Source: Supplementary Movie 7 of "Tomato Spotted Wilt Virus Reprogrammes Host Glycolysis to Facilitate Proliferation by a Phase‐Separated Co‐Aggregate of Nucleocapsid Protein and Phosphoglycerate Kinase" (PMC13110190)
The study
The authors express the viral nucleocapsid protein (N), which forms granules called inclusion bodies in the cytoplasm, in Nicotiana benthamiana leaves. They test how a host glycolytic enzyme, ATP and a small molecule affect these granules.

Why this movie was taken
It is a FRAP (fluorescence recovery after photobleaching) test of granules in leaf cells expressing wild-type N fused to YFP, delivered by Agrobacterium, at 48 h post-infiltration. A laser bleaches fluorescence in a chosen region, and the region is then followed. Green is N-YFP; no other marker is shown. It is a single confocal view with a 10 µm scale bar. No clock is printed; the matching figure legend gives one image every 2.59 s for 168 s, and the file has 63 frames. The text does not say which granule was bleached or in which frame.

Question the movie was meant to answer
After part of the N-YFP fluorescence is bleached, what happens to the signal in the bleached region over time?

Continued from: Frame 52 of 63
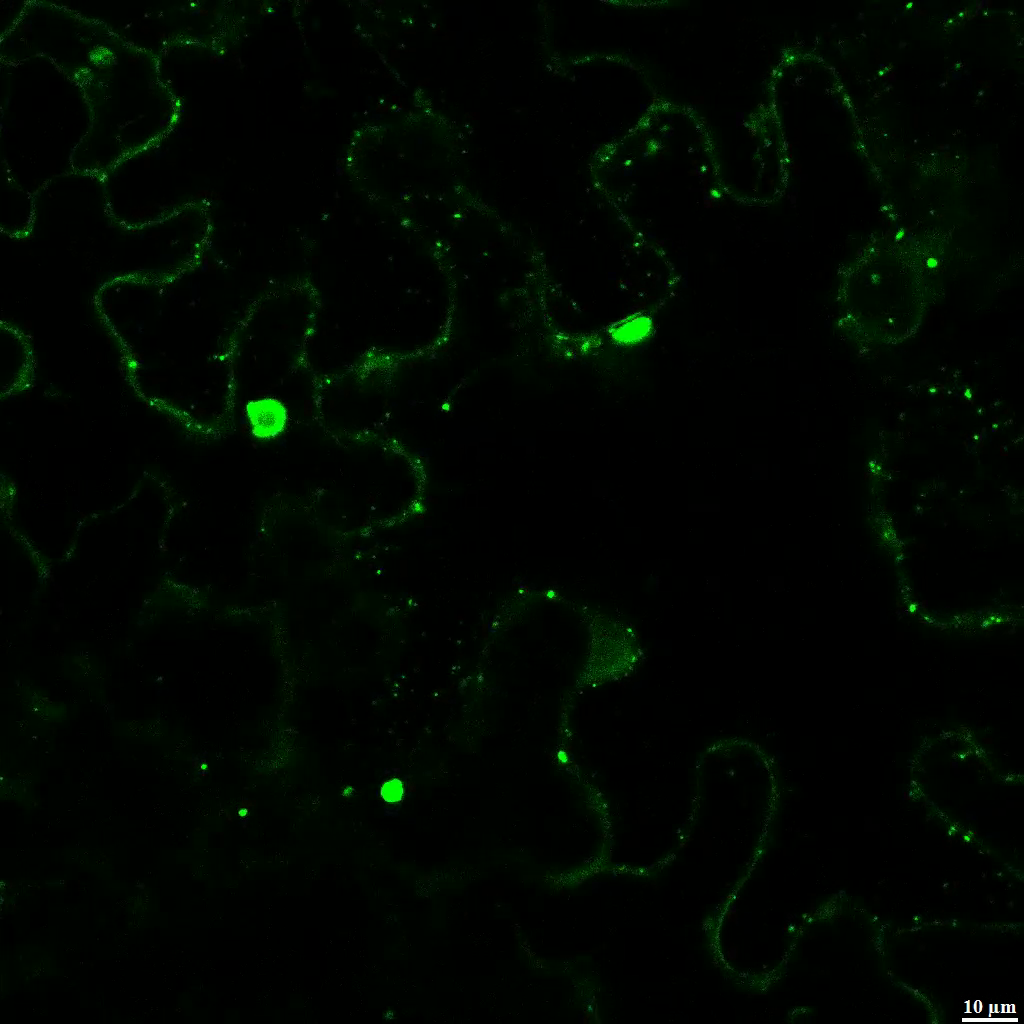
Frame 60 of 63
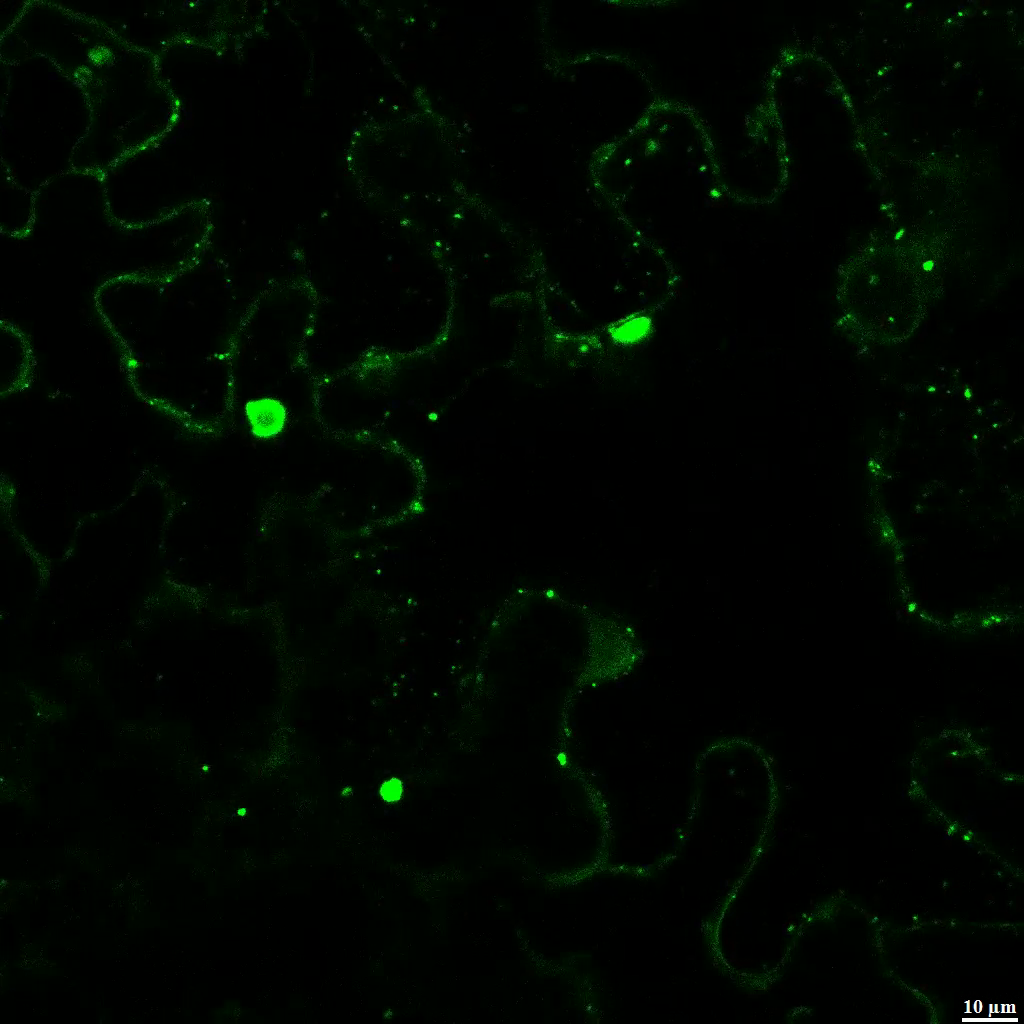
N-YFP exchange into the bleached core remains slow and incomplete about 145 s after the bleach. The dim patch is at most slightly smaller and brighter than 21 s earlier, a gain close to the variation between neighbouring frames, and a darker core is still visible inside the saturated rim. So far, then, N is mobile enough to raise the whole core, middle and margin alike, from about a third to nearly three-quarters of the saturated level, but not to erase the spot. That argues against both a freely mixing liquid and a fully rigid aggregate. Slow turnover of N–N or N–RNA contacts, with or without a permanently bound fraction, would explain this; clipping at the rim prevents choosing between them.

The tethered granule holds nearly still until frame 56, then moves about 3 µm away from the elongated body as its bent strand straightens and appears longer, as if the strand were being drawn out or shifted by the cytoplasm. A short cytoplasmic projection also becomes clear near that body. In the cluster, the small granule touches the larger one around frames 53–55, parts from it by frame 56, then fades by frame 58, so contact does not become lasting fusion.

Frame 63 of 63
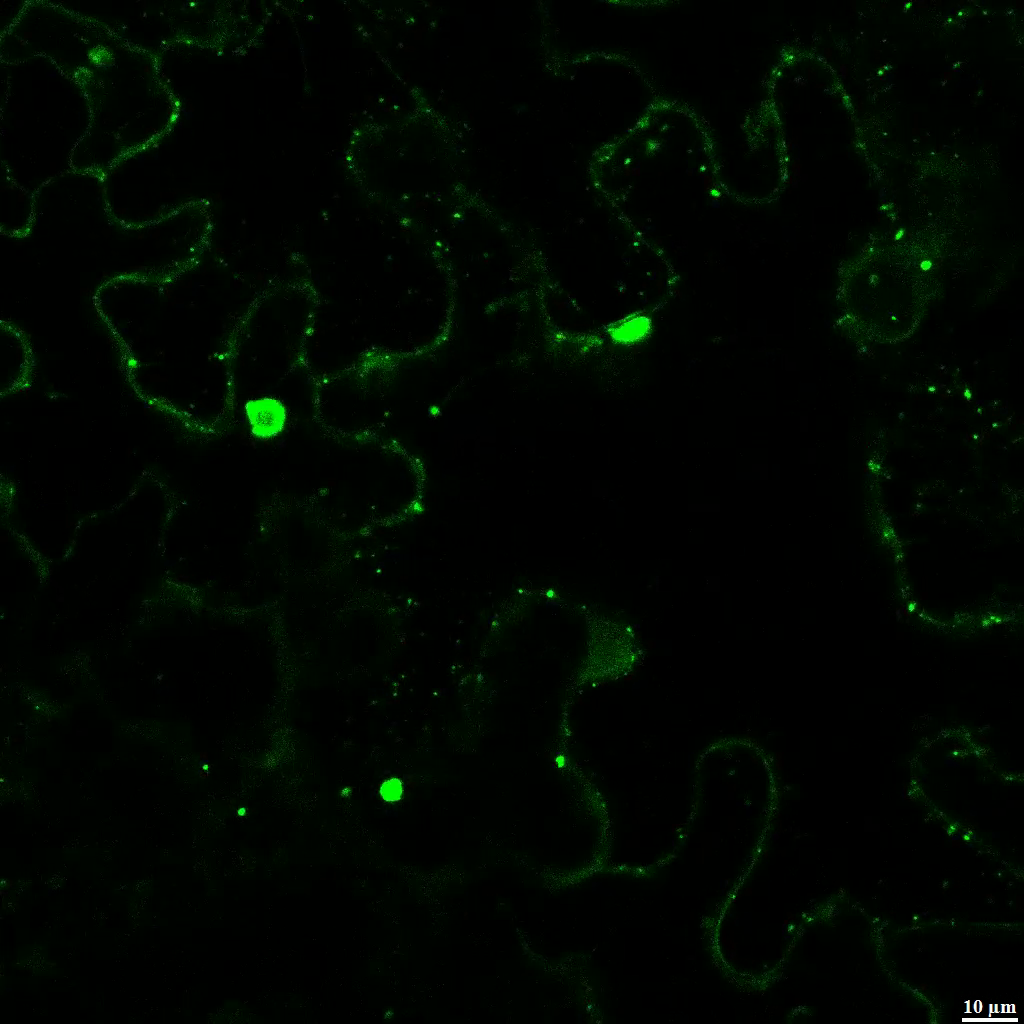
N-YFP exchange shows no further measurable gain in the last 8 s. About 153 s after the bleach, the core of the inclusion body is still dimmer than its saturated rim, with differences no larger than frame-to-frame noise. This interval is too short to show whether a plateau has been reached.

The movie therefore answers its question with substantial but incomplete recovery: the core rises from about 36% to 73% of the saturated level, with half of the rise in roughly 35 s, nearly evenly from middle to margin, while the body keeps its lobed outline. N is probably held in a dense, viscous or gel-like network whose contacts break and re-form over tens of seconds. Because the true starting level was above the display's ceiling, the core regained at most about 60% of its lost signal. Even full mixing would not restore it all, since the bleach removed part of the body's own supply. One granule cannot reveal whether ATP helps keep N mobile.

The cytoplasm remains active: the tethered granule shifts only about 1 µm, while a small granule beside the elongated body fades from view, probably by moving or leaving focus, with no fusion seen.

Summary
*N. benthamiana* epidermal cells hold N-YFP in two pools: a dim one in the thin cytoplasm around the vacuole, and a dense one in granules, from submicron puncta to inclusion bodies 4–7 µm across. From other work, N binds viral RNA and self-associates [PMC4326804]; such contacts probably hold N in the bodies. The largest body was intact through frame 3 (about 5 s). In frame 4 (probably about 15 s, allowing for the bleach step) its core was bleached inside a bright rim. N-YFP then refilled the core slowly, from about 36% of the saturated level to 49% by 21 s after the bleach, 59% by 41 s, 67% by 83 s and 73% by 153 s. Middle and margin brightened almost together. The body kept its lobed outline. N therefore exchanges while the body holds its shape, as in a viscous or gel-like material. Meanwhile small granules shifted within seconds, probably carried by cytoplasmic streaming.

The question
Signal returns to the bleached core slowly and incompletely. Frame 3 is the pre-bleach state, and frame 4 shows the sharp dim core. Frames 12, 20 and 36 show it brightening; half of the rise takes about 35 s, and later gains are small. The near-even rise does not fit slow diffusion from the rim alone. It fits release of N from its contacts as the slow step, entry from above and below focus, or both. The shrinking of the dim patch is no evidence for the rim, because even brightening under a saturated display shrinks it too. Frames 52–63 show a core still dimmer than its rim. The movie clearly shows that some N is mobile and how fast, but not how much: the starting level was saturated, so recovery was at most about 60% of the lost signal. Only one body was bleached, no plateau was established, and a slow fraction and an immobile fraction cannot be separated.

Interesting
1. A small granule stays at the end of a faint strand from frame 5, swinging up to 4 µm as the strand bends and straightens. N granules may ride on transvacuolar strands driven by actin and myosin. The linked motion is fairly certain, the mechanism a guess, though granules of a rhabdovirus phosphoprotein are tethered to ER and move with actin in this host [PMC8887900]. Label actin and ER and apply latrunculin B.

2. Beside the elongated body, a small granule repeatedly meets a larger one and a granule later parts from it (frames 4–12, 28–34 and 53–56), with no lasting fusion seen. These may be brief fusion and fission, contacts between surfaces that resist merging, or overlap in depth. Confidence is low, because granules leave focus. Fast 3D imaging with ER and actin markers would show contacts and fusions.

3. The unbleached body in a lower cell shifts and turns by frame 4, then slowly becomes rounder: its length is 1.3 times its width until about frame 8 and about 1.1 times from frame 36, at constant area. The bleached body stays lobed. Bodies may differ in fluidity with size or age, or the smaller one may only be turning in depth. Confidence is low. Unsaturated, faster 3D imaging and FRAP across body sizes and expression times would test this.

